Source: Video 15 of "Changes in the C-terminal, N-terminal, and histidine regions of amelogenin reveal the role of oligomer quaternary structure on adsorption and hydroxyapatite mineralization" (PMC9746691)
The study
Amelogenin is a protein needed to form tooth enamel. The authors delete chosen residues from the recombinant protein and test how this affects its interaction with the calcium phosphate mineral hydroxyapatite (HAP). No cells are filmed.

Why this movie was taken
It belongs to a concentration series for variant H8, which lacks eight histidines of the central region. The supplement lists it as H8 at 63 ppm (62.5 µg/ml); the frames do not print protein or concentration. In situ atomic force microscopy images the (100) face of a micron-sized HAP single crystal in protein solution (25 mM Tris-HCl, pH 8.0, ambient temperature). There is no fluorescent marker: colour presumably shows surface height, brighter being higher (no colour scale is given). Single panel, 50 frames; the printed clock runs from 0 to 125.30 min. In the paper, time zero is when protein solution is injected into the liquid cell. Scale bar 200 nm.

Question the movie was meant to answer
Does the crystal surface change after the protein is added, and if so, how, where and how fast?

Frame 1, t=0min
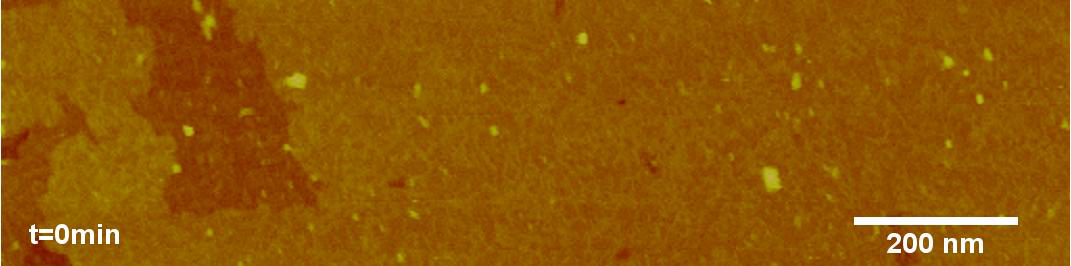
The system is a protein meeting a mineral: amelogenin, which ameloblasts secrete into forming enamel, and the (100) face of hydroxyapatite, the calcium phosphate that enamel crystals are made of. In other work, amelogenin assembles into oligomers and larger nanospheres, and its charged C-terminal tail is thought to help it bind mineral. The central region is rich in histidines, which are mostly uncharged at pH 8 but may still support protein-protein contacts or mineral binding. H8 lacks eight of them, so the experiment asks whether the protein can still adsorb, assemble or alter the mineral without them.

At injection the crystal face is largely bare, with broad, flat terraces. A lower terrace lies exposed between ragged edges, probably steps about a unit cell high, though without a height scale this cannot be checked. Such edges expose undercoordinated ions, making them plausible sites for binding, growth or dissolution. Scattered raised particles, mostly about 10-25 nm across, sit on both levels and sometimes at an edge. They could be the first adsorbed protein, mineral fragments or contaminants. New, persistent particles would suggest adsorption, whereas moving edges would mean that the mineral is growing or dissolving, or that a protein layer is spreading.

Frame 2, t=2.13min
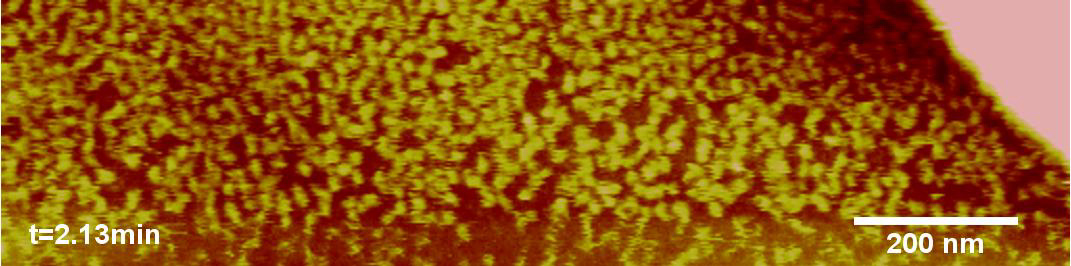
H8 is adsorbing to hydroxyapatite within about two minutes of injection: particles roughly 12-25 nm across now crowd a face that was nearly bare, some touching in short chains, with gaps between them. So many similar particles appearing at once point to protein rather than debris or mineral nuclei. Their lateral size, broadened by the tip, fits small amelogenin assemblies, but whether these form in solution or on the crystal cannot be told. The eight histidines are evidently not essential for binding. Particles spread across the face rather than only along steps, so the terraces themselves probably offer binding sites.

The smoother strip along one margin, with few particles, may have been scanned before most protein arrived, or reflect an unstable height baseline. The tall, sharp-edged mass at the opposite corner is too large to be a protein layer; it is probably a neighbouring crystal step or debris brought in by drift, since the earlier terrace edges are unrecognisable. Mineral growth or dissolution therefore cannot be judged here.

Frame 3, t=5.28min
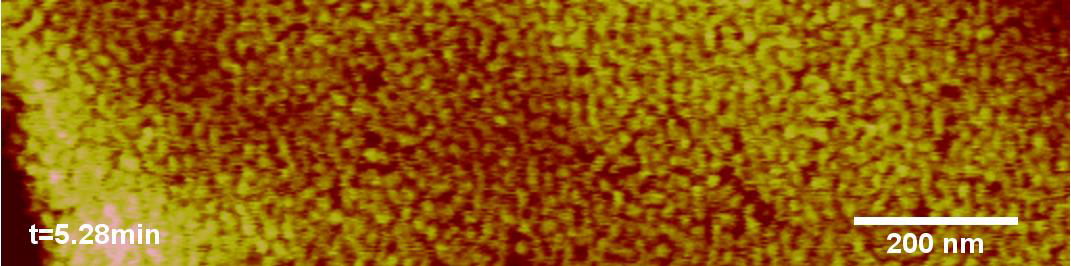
H8 is filling in the layer on hydroxyapatite: particles of much the same width as before, roughly 10-25 nm, now pack more closely. The field has drifted about 330 nm, but the same ground can still be matched. There the particles are about 13% more numerous and the gaps wider than about 12 nm have almost gone. Because coverage has risen without widening of the particles, the layer is probably gaining new small assemblies in open sites rather than enlarging those already bound. Part of the earlier pattern is still recognisable, so at least some assemblies from 2 min have stayed. Most of the crowding was in place by then, so binding seems to be slowing as free sites run out.

This drift carried the tall mass out of view; it did not dissolve. The same drift brought in a deep edge on the opposite side, perhaps a crystal step or the crystal's margin. Particles coat the higher ground beside it, but that extra height could be mineral relief or image tilt, so it is not evidence of a second protein layer. The covered mineral itself still cannot be judged.

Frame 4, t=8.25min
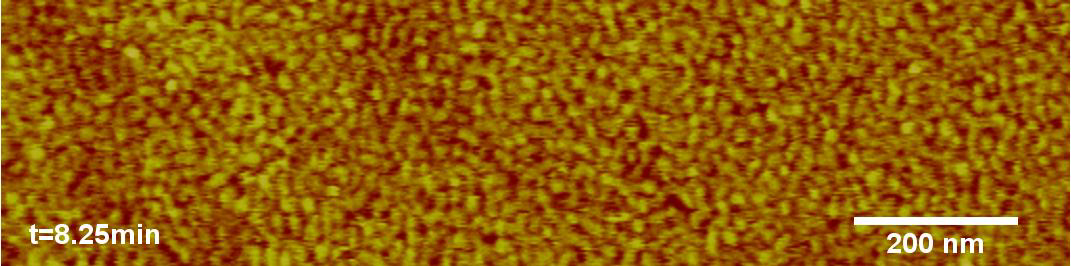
H8 now forms a nearly continuous, single-textured layer on this stretch of hydroxyapatite, and adsorption appears to have nearly saturated. The particles remain roughly 10-25 nm wide and tightly packed. On ground seen in both scans, neither their number nor the area of the gaps has changed clearly in three minutes, which fits fast initial binding that stops as open sites run out. The narrow gaps may not be bare mineral, because the tip may not reach the bottom of them.

No patches stand a clear step above the rest and no large aggregates sit on top, so the assemblies probably bind mineral more readily than they stack on one another. They show no obvious rows or lattice. Their pattern is only partly preserved from the last scan, so bound assemblies may still be shifting, exchanging or gaining neighbours, although uneven tip contact would also blur the match. The deep edge has gone because the field drifted about 120 nm; protein could hardly fill such a drop so evenly in three minutes. Beneath the coat, mineral steps cannot be seen, so growth or dissolution remains untested.

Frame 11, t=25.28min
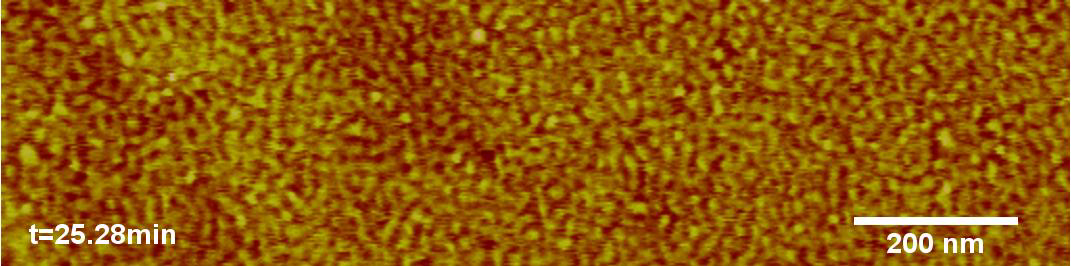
H8 holds a near-saturated layer on hydroxyapatite, with no rise in coverage over these 17 minutes, but the layer is not frozen. The field is now steady enough to follow landmarks: a taller particle near the upper edge and a broad raised patch at the upper left keep their places throughout. At least some assemblies therefore stay bound for over ten minutes. The patch was already there at 8 min, so it may be mineral relief or background rather than new stacking.

Between these landmarks the fine pattern carries over from one scan to the next, then is gradually lost, so that about half of that scan-to-scan match has gone by 25 min. Scan noise alone would not make the match fall steadily with time, so bound assemblies are probably shifting, changing shape or exchanging within the layer. One ridge about 30-35 nm long shows this: it is clear from about 13 to 23 min, then breaks up into round spots by 25 min.

On the raised patch a single assembly becomes distinctly tall by 18 min and stays so, an isolated case of extra height rather than a second layer. The mineral beneath remains hidden.

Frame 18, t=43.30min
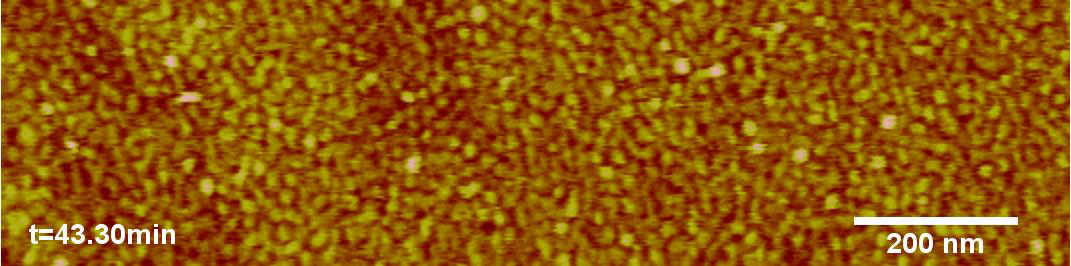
H8 now carries a sparse population of taller assemblies on its near-saturated layer. They begin to appear at about 28 min, and many are present by 36 min. In the part of the face kept in view, about 5 at 25 min become about 18 at 36 min and 23 at 43 min. They are about 15-20 nm wide, scattered singly or in occasional pairs, and at least one toward the left is elongated, nearly 30 nm long. Most then keep their places to 43 min, so they are bound, not passing material.

Many jump to full height within one scan, which fits an assembly landing on bound protein, or a bound one recruiting more; height alone cannot separate these. A change in the tip or its force could have revealed softer protrusions around 36 min, when many emerge together. A simple change in contrast is unlikely, because the roughness of the layer between them does not change.

The layer between them stays closely packed, so this is not a spreading second layer: protein-protein stacking remains rare compared with mineral binding. The mineral beneath remains hidden.

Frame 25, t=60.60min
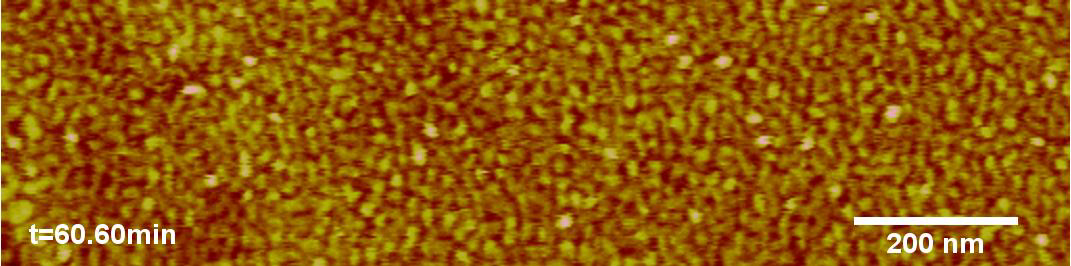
H8 remains a near-saturated layer on hydroxyapatite, changing only at scattered points. About three-quarters of the taller assemblies from 43 min, including a close pair and a small cluster beside it, keep the same spacing to 60 min, with only a common drift of about 10 nm. They are therefore held firmly, with little sign of lateral diffusion.

About five more sites have become tall, at different times: three by about 46 min and others by 48-51 min. Most go up within one or two scans and stay up. This staggered appearance is harder to explain by a single tip change and favours slow, local addition of protein, or rearrangement of assemblies already bound. At least four of the earlier tall assemblies have meanwhile sunk, so the total is nearly unchanged. Some of these losses may be protein leaving, or a flexible assembly less well tracked by the tip.

The taller assemblies have neither spread into patches nor clearly seeded neighbours, so stacking is still rare. The packed texture shows no lasting order, and the mineral beneath remains hidden.

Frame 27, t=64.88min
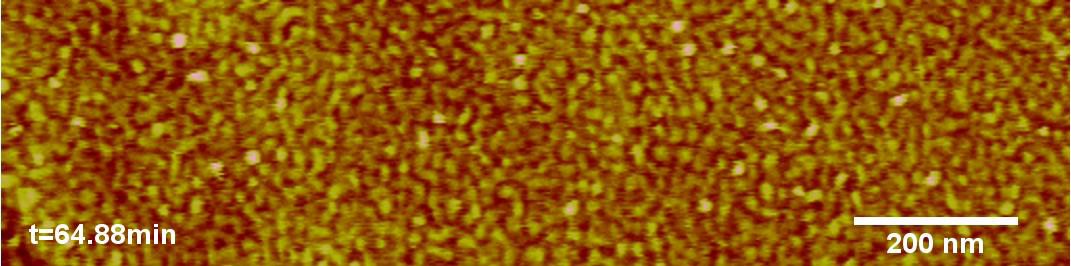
H8 is making only a few local height changes in an otherwise near-saturated layer, and the number of tall assemblies barely changes, at about 24 to 26. About four in five of those tall at 60 min are still tall at 65 min after a shared drift of about 18 nm, so they remain anchored.

Two older tall assemblies, one above the elongated assembly toward the left and one near the upper centre, looked thin or streaked at 60 min and are compact again by 65 min. Because protein was already standing there, this is more likely a change in its compactness or in tip contact than new binding. Right of centre, one or two sites do rise by 63-65 min, perhaps through local addition.

The reverse also occurs: two sites left of centre, one of them tall in most scans since 36 min, sink into the layer. Height is therefore fluctuating at individual sites, through flexible protein, local exchange or uneven tip contact. The texture between the tall assemblies is no more ridged or ordered than before.

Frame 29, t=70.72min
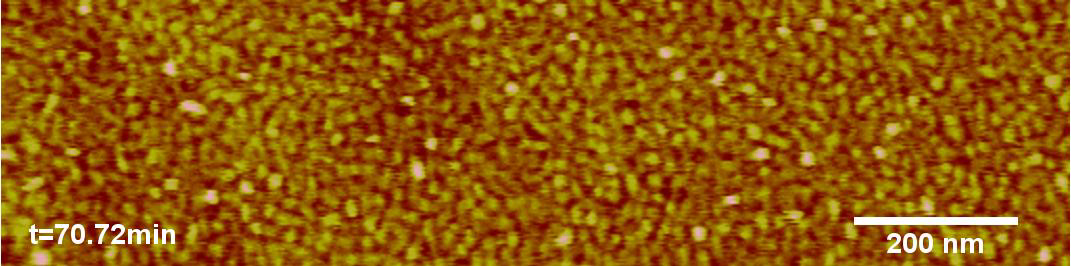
H8's protein layer stays firmly anchored, and a few sites gain height. Nearly all the tall assemblies from 65 min can be matched at 70.72 min with almost unchanged spacing, after a common drift of roughly 36 nm. That drift, rather than detachment, explains why the raised patch and low spot near the left margin have slipped down toward the edge of view.

Against this fixed pattern, three sites rise where there was no tall assembly at 65 min: two toward the right, one of them beside the older cluster, and one low in the field left of centre. The elongated assembly toward the left lengthens from about 26 to 33 nm, perhaps by gaining protein or touching a neighbour. Only one clear loss, near the left margin, sets against these, so local addition is slightly ahead. With so few sites, flexible protein, exchange or varying tip contact could each still explain the difference.

The packed layer shows no ordering, no second layer spreads, and the mineral stays hidden.

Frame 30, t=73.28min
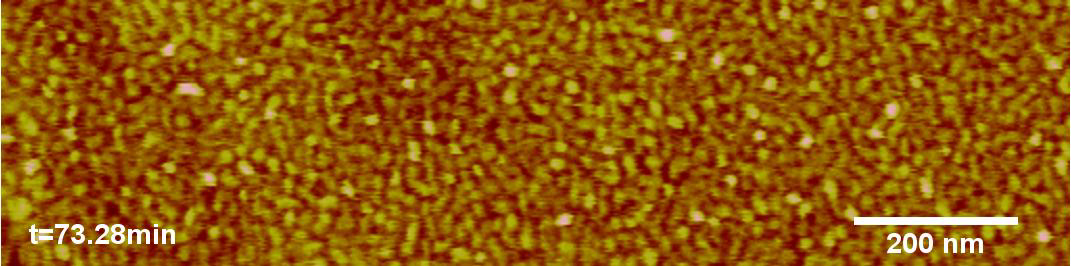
H8's layer did not change overall in this 2.6 min interval: the assemblies stay anchored to hydroxyapatite and only individual sites vary in height. Nearly all the tall ones can be matched after a common drift of about 20-25 nm, opposite in direction to the last one. The pattern is displaced as a whole whichever way the field drifts, so this is stage or sample movement rather than protein sliding over the mineral.

The elongated assembly toward the left keeps its length and outline for another scan, so it is probably a stable contact between neighbours or a larger assembly. Elsewhere, two sites right of centre go from streaks to compact, taller spots, while one near them and another near the centre fade. These opposite changes are no larger than earlier scan-to-scan flicker, so they may reflect flexible protein or variable tip contact rather than net binding or loss. No second layer or lasting order appears, and the mineral remains hidden.

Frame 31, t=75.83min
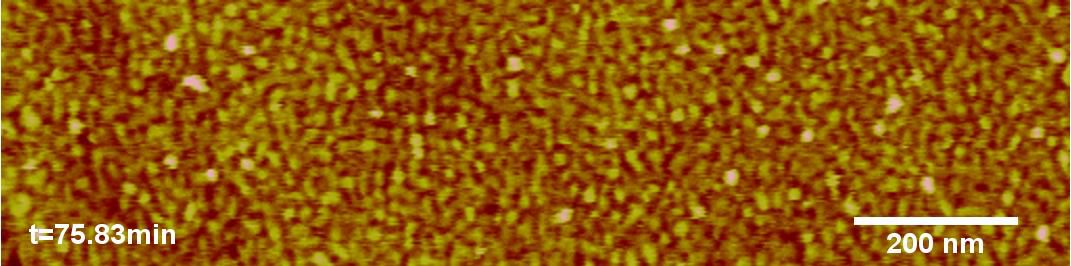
H8's layer stays bound and close to saturated, with height still varying only at isolated sites. Most of the tall assemblies from 73 min can be matched after a shared displacement of roughly 5-13 nm. That displacement is larger toward the upper edge, so it probably reflects drift during the scan rather than protein sliding over hydroxyapatite.

The elongated assembly toward the left keeps its length of about 33 nm but now looks bent, with one end angled from the other. This fits two neighbouring assemblies in contact better than one rigid particle, although distortion by the scanning tip could also alter the outline.

To the lower right of centre, one site goes from a faint streak to a compact, tall spot, while an assembly nearby and another near the left margin fade. Gain and loss look balanced in this short interval, and each change is within earlier scan-to-scan flicker, so net stacking is not shown here. The mineral beneath remains hidden.

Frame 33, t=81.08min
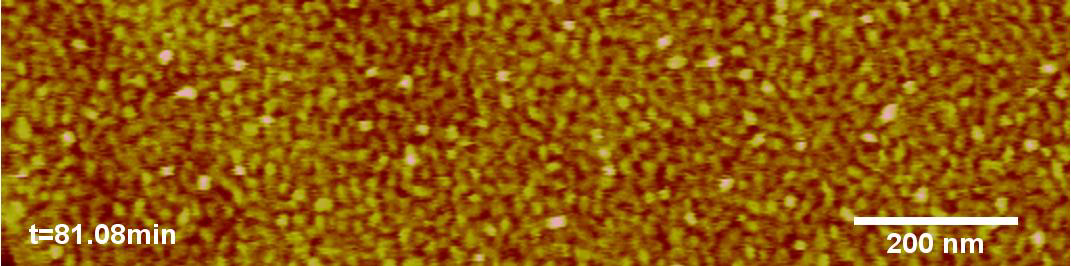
H8 gains tall assemblies over these five minutes, while its layer stays near saturation and anchored to hydroxyapatite. In the part of the face kept in view they rise from about 28 to 35. Nearly all those from 76 min can be matched; the field barely moves by 78 min, then drifts, for a net 14-21 nm that is larger toward the upper edge.

About eight sites rise, some by 78 min and others by 81 min, scattered from the left margin to the right. Some, such as one left of centre, had been tall earlier and recovered, while others had never stood out. Only two or so clearly sink. Slow net stacking at scattered sites is therefore plausible, although returning sites and varying tip contact inflate the count.

The elongated assembly toward the left loses its bent outline and shortens from about 33 to 28 nm, with a streaked end. The bend was therefore not a lasting arrangement, and my reading of two stable neighbours is weaker. The new tall assemblies are scattered rather than spreading from old ones, and the layer between them shows no ordering.

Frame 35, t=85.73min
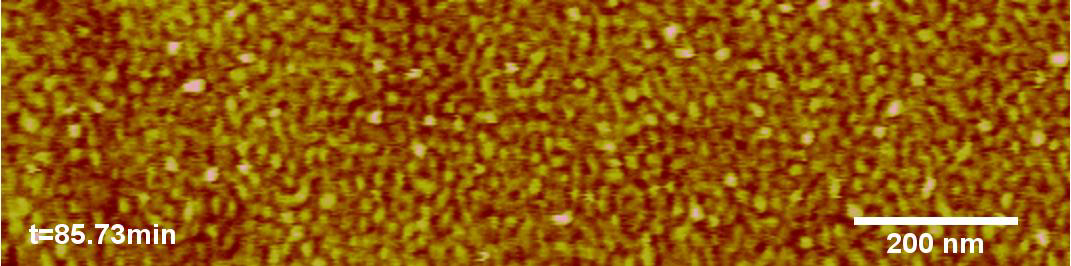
H8's layer stays bound to hydroxyapatite near saturation, and the tall assemblies gained by 81 min are largely kept, at about 35 then and 36 now. Nearly all of those from 81 min can be matched after a shared shift of roughly 11-15 nm, again larger toward the upper edge, as expected from drift during the scan. Their persistence argues against a one-scan tip effect.

The elongated assembly toward the left regains a solid outline nearly 30 nm long, so its shortened, streaked end at 81 min probably reflected a flexible part or poor tip contact, not lost protein. Whether it is one large assembly or two in contact stays open.

A few sites change within this steady number. Two toward the left, one of them near the margin, become tall by 83 min and stay so, while one near the upper left margin that had risen by 81 min sinks again.

A hook-shaped ridge about 30 nm long, toward the lower left, persists across the last two scans. Locally, contacts between neighbouring assemblies may last minutes, but no wider order develops.

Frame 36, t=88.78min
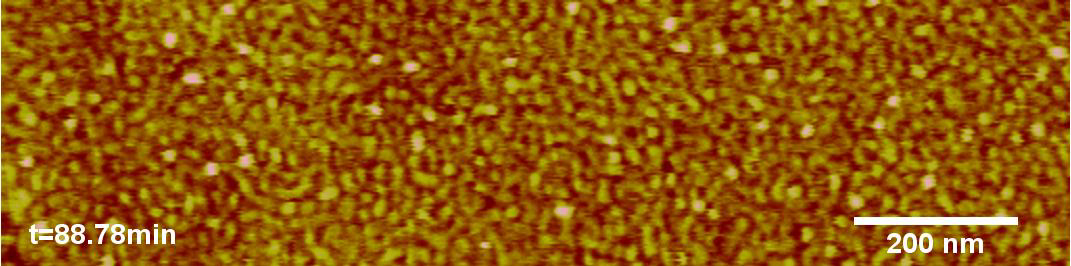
H8 shows more tall assemblies in this scan, about 45 against 36 three minutes ago, on a layer that stays bound and near saturation. Almost all of those tall at 86 min keep their spacing through a shared shift of about 6-11 nm, so the protein is still not sliding over the mineral.

Several sites go from streaks to compact, tall spots: one near the left margin, one beside an older tall assembly toward the lower left, one left of centre, and others toward the lower right. One at the far lower right had never stood out before and is a candidate for fresh addition. The left-of-centre site is probably the assembly that had sunk to a streak, and its return at the same spot suggests that the protein had stayed there, loosely held or poorly tracked by the tip. The rise is therefore part addition, part recovery, and one scan cannot divide them. A few assemblies left of centre and near the upper right become less distinct.

The hook-shaped ridge is no longer clear, so that contact may not have lasted. No second layer or wider order appears.

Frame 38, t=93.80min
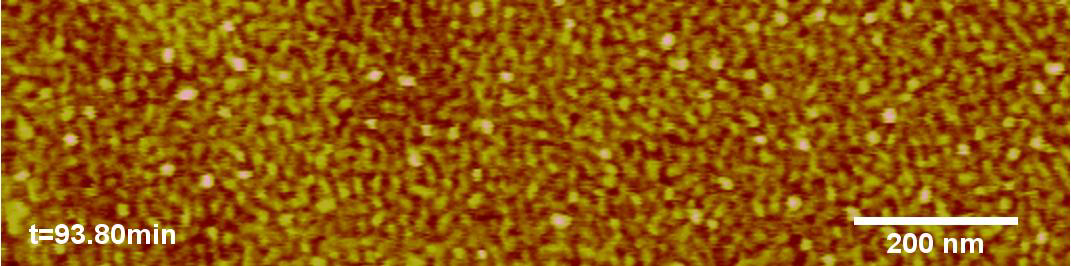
H8's tall assemblies mostly hold: of about 40 followed at 89 min, roughly 35 are still tall at 94 min. The least secure are those that had only just risen. Of the four that became compact by 89 min, at least three, near the left margin, toward the lower left and near the lower right, are lower or streaked by 94 min. Their rise was therefore probably a swing between compact and loosely held protein, or varying tip contact. The total slips back a little but stays above that at 86 min, so the gain was partly flicker and partly lasting.

Others move the opposite way: an upper-left assembly and one nearer the left margin become taller by 91 min and remain so, while sites left of centre and toward the lower right are tall by 94 min. The elongated assembly thins to a streak at 91 min, then regains its solid outline of about 25 nm, supporting the idea that its protein stays in place while its measured shape varies.

Tall assemblies shift together by about 17-21 nm, larger toward the upper edge, as drift would produce. No second layer or wider order develops.

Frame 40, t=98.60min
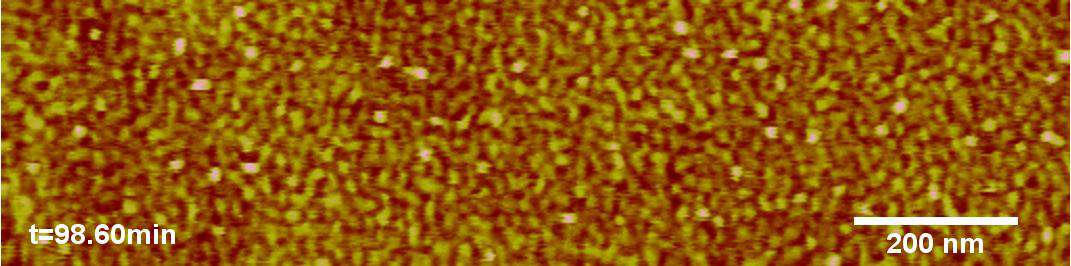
H8's layer remains bound to hydroxyapatite and near saturation, with no net stacking. Most tall assemblies from 94 min keep their neighbours through a shared shift of about 11-20 nm, mostly after 96 min and again larger toward the upper edge, as drift would produce.

Toward the lower left, the assembly that had risen by 89 min and sunk to a streak by 94 min is compact and tall again at 98.6 min. Repeated swings at one anchored spot fit protein that stays put while its shape or tip contact varies better than repeated loss and rebinding. One left of centre likewise dips to a streak at 96 min and recovers. By contrast, an assembly toward the lower right sinks over two scans, perhaps through loss of protein, though it could also return.

The elongated assembly stays solid, about 30 nm long at 96 min and nearer 23 nm at 98.6 min, within its earlier variation. The packed texture shows no wider order.

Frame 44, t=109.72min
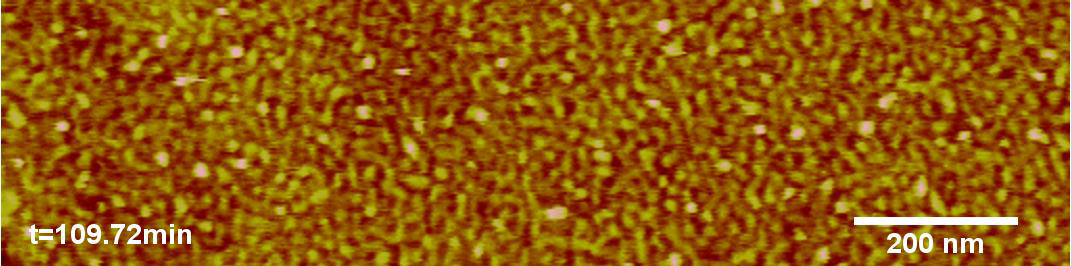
H8's layer stays near saturation and anchored to hydroxyapatite, with several local changes lasting longer than one scan. Most tall assemblies keep their neighbours, barely moving until 104 min and then shifting together by about 17-21 nm, so this is drift rather than protein sliding.

Left of centre, a compact assembly becomes an oblique, elongated one by 104 min and keeps that form for three scans, reaching about 20-30 nm long. It may be recruiting or touching a neighbour, or rearranging. Toward the left margin, just beyond the elongated assembly, a site with nothing tall before rises by 104 min and is taller still at 110 min. These fit slow local addition or rearrangement better than flicker. About five sites rise in all, while few are clearly lost, and the tall assemblies go from about 38 to 43. That is only a little beyond scan-to-scan scatter, so net stacking in this interval is likely rather than shown.

The older elongated assembly toward the left again alternates between streaked and solid, so its outline still depends partly on tip contact or flexible protein. The packed layer gains no wider order.

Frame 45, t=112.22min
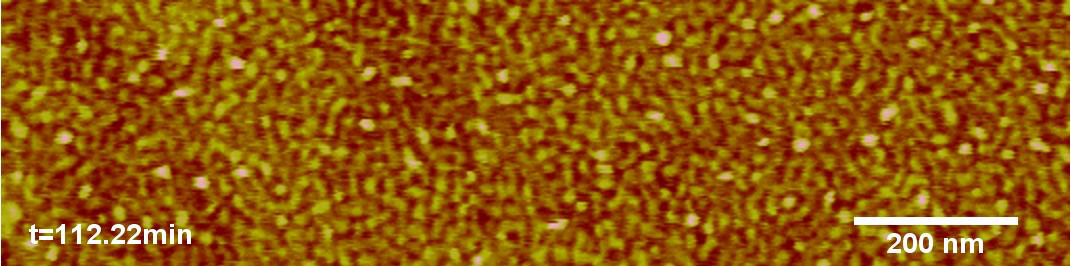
H8's layer stays bound to hydroxyapatite and near saturation, with no net stacking over these 2.5 min. Most tall assemblies keep their neighbours through a shared shift of about 13-15 nm, so the protein is still not sliding over the mineral.

The oblique assembly left of centre looks fainter, but keeps its length and nearly all its height for a fourth scan. This supports a lasting change there, either local addition or two neighbours in contact, better than a passing tip effect. Three other assemblies do sink: two toward the left, both of which have risen and fallen before or stood for many scans, and one near the upper centre that had only just risen.

Other sites rise, including one near the upper right and one toward the lower right, while a tall assembly near the lower centre thins to a streak. The older elongated assembly toward the left keeps an outline of nearly 30 nm, again suggesting that its protein stays in place.

The packed layer between the tall assemblies shows no measurable change in how ridged it is, and no ordering.

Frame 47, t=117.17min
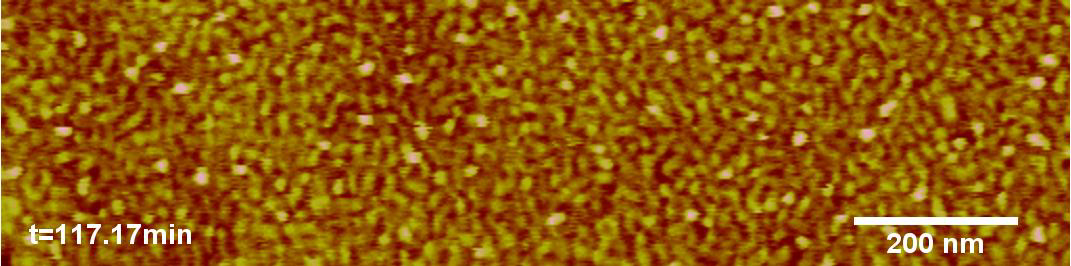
H8's layer stays bound to hydroxyapatite and near saturation. Most tall assemblies keep their neighbours through a shared shift of only about 6-7 nm, mostly by 114.6 min, so the sample is briefly steadier and the protein still shows no sliding.

Three sites in the upper part of the field, two left of centre and one just right of it, rise by 114.6 min and stay up, perhaps by local addition. One of these had been briefly tall at 110 min; the other two had not stood out before. The oblique assembly left of centre becomes somewhat taller and more compact, and a site near the left margin that had sunk at 112 min returns. The lower-centre assembly likewise recovers from a streak, and the elongated one toward the left thins and then fills out again. Return at the same spots fits anchored protein whose shape or tip contact varies.

A few assemblies right of centre become lower or streaked. Rises outnumber losses, taking the tall assemblies from about 39 to 44, but this only restores the number seen at 110 min. No second layer or wider order develops.

